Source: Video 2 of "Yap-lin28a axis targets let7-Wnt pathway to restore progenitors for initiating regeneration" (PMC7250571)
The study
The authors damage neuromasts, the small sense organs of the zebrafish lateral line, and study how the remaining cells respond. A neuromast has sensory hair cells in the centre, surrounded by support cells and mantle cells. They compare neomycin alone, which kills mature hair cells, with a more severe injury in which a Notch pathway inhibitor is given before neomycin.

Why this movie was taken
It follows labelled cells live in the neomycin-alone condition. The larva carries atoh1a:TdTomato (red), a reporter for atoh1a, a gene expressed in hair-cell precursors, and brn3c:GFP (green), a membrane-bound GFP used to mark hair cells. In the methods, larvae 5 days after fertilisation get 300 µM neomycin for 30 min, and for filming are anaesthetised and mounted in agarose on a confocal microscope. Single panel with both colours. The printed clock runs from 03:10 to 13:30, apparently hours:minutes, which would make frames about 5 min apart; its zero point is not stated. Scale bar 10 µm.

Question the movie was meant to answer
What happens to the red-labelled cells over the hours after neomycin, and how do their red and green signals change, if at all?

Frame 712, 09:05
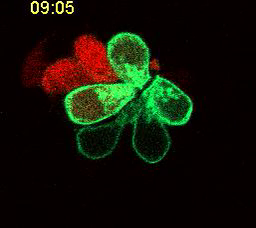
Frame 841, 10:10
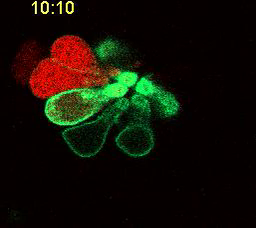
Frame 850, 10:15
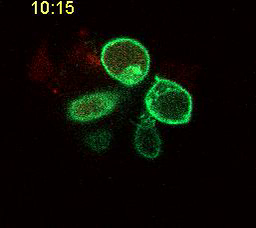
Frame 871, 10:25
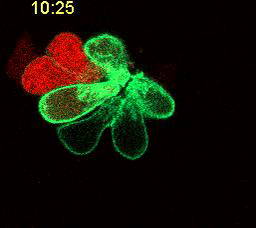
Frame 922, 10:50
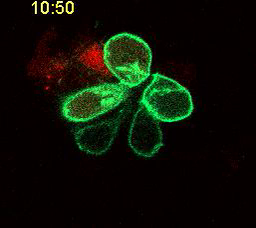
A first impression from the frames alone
Two undivided atoh1a:TdTomato-rich cells switch on brn3c:GFP almost together. Seen: no GFP outline is detectable on this body up to about 07:30. A GFP seam is traceable from 07:50, rims on outer edges from about 09:35, and one apical spot per cell by 12:15. No rounding or cleavage appears while TdTomato stays strong. Inference: atoh1a-positive cells present after neomycin differentiate directly, and the near-shared timing suggests they are sisters with a common clock. The delay between visible TdTomato and visible GFP is at least 4.5 h here. Because the two cells cannot be told apart early on, a division before filming is possible, and one at the very start is not fully excluded.

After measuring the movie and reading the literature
Paired hair-cell precursors turn on green marker together
In one film after neomycin, a single-looking red precursor body becomes two lobes between about 06:00 and 07:00 on the movie clock, and the two resulting cells gain the green hair-cell membrane marker at about the same time from roughly 07:30, as expected if one precursor divided into two hair cells, which is what the authors report.

What cannot be tested comes first. This film has no nuclear marker, no z-stack and no second pair to compare, so division, sisterhood and any shared clock are not directly seen. Everything below concerns two cells in one neuromast.

Hair-cell precursors in the fish lateral line usually divide once into two hair cells. The first reader proposed that two red cells here skip division and switch on brn3c:GFP nearly together. The timing holds up; 'undivided' does not.

The film has 125 distinct images, 5 minutes apart. I measured GFP at the edge of each red cell minus GFP just inside, which cancels red bleed-through. The signal is near zero at 06:00 and rises in parallel in both cells: 4.3 and 2.6 at 07:30, 13.7 and 10.8 at 09:30, 45 and 46 at 12:30. The boundary between them passes noise from 07:45 and is faintly visible from 07:25-07:40. Fitted onsets are 6.5 and 6.4 h, each with an interval over an hour wide. One measure disagrees: by a strict noise threshold the upper cell passes only at 09:25 against 07:45 for the lower, probably because a bright neighbour raises its noise. A third, dim red cell never gains a rim, and red-negative cells brighten only slightly, so gain or bleed-through is not the cause.

For division I counted, at matched focus, frames where the red body has a cleft of at least 3 pixels: 1 of 16 before 05:42, 5 of 8 from 06:00 to 06:50, and 17 of 17 from 07:00 to 09:20. Against a clean event, there is a notch at 03:40, three nearly convex frames at 06:35-06:45, and a red bleb distorting the shape around 06:00-06:25. Two-lobing is therefore secure only from about 07:00. Red dye cannot show a border between touching cells, so an earlier division remains possible.

The source paper gives the ordinary answer. Its legend says one Tomato-positive cell divided into two GFP-positive hair cells; Figure 5-figure supplement 1A marks one cell at 4 h and two at 13 h, and Figure 7A draws the same route. The nearest other paper, PMC6363392, describes a dividing prox1a cell gaining pou4f3:gfp. Only the GFP timing curve of one pair is added here.

I infer division within the film at about 75%, and sisters either way at about 93%. The reader's sister idea therefore fits; direct differentiation without division is unlikely, and the shared clock is untested.

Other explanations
(1) Sisters of a division before 03:10, touching at first and separating later in the plane: about 18%. For: notch at 03:40, brightness step inside the body at 04:15-04:20, and red cannot show a border. Against: 15 of 16 focus-matched frames before 05:42 have no cleft; the authors call it one cell. (2) Two unrelated precursors differentiating directly with coincident timing: about 6%. For: nothing specific, only that no division was seen directly. Against: similar red level, shared seam, authors' account, known biology. (3) Bleed-through, focus or display gain producing the GFP rim: <1%. Against: a thin rim rising while red stays level, absent from the dim red cell, and only a small rise in red-negative cells.

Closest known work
Nearest other paper: PMC6363392 (opened, passages): Figure 1-video 1, a dividing prox1a:tagRFP cell in regeneration gains pou4f3:gfp. Same: division, then the hair-cell marker. Different: prox1a red falls there; here atoh1a TdTomato stays. PMC7250571 (source, opened): the same cells, division and GFP gain. PMC7806267 (opened, passages): a precursor divides into two spherical daughters which rock and grow apical protrusions in 30-40 min; about 8 h from first myo6b GFP to polarised bundles. PMC6433462 (opened, passages): each progenitor divides to give two hair cells (cites Wibowo 2011, Lopez-Schier and Hudspeth 2006, not opened). PMC2637426 (opened, passages): hair cells are born in pairs and reappear around 12 h. Left as new: only the brn3c:GFP curve for one pair, with no lag resolved at about 1 h.

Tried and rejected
Total red area as a division test: dominated by focus. Aspect ratio as an anaphase sign: elongation at 05:05-05:10 also occurs at 03:50 and 04:05 in apical slices. Dark line in red between lobes: invisible even late, so its early absence says nothing. Upper-rim 3 SD onset (10:20 in a check:25): contaminated by the adjoining hair cell, so read from the fitted curve, and reported as contrary evidence. Dim nucleus at 03:20, 03:45, 04:20 as an interphase sign: confounded with depth. Cleft onset at exactly 06:00: withdrawn after a check found 3 of 8 frames without a clear cleft and a check showed the bleb. The first reader's 4.5 h delay is time since filming began, not since atoh1a onset.

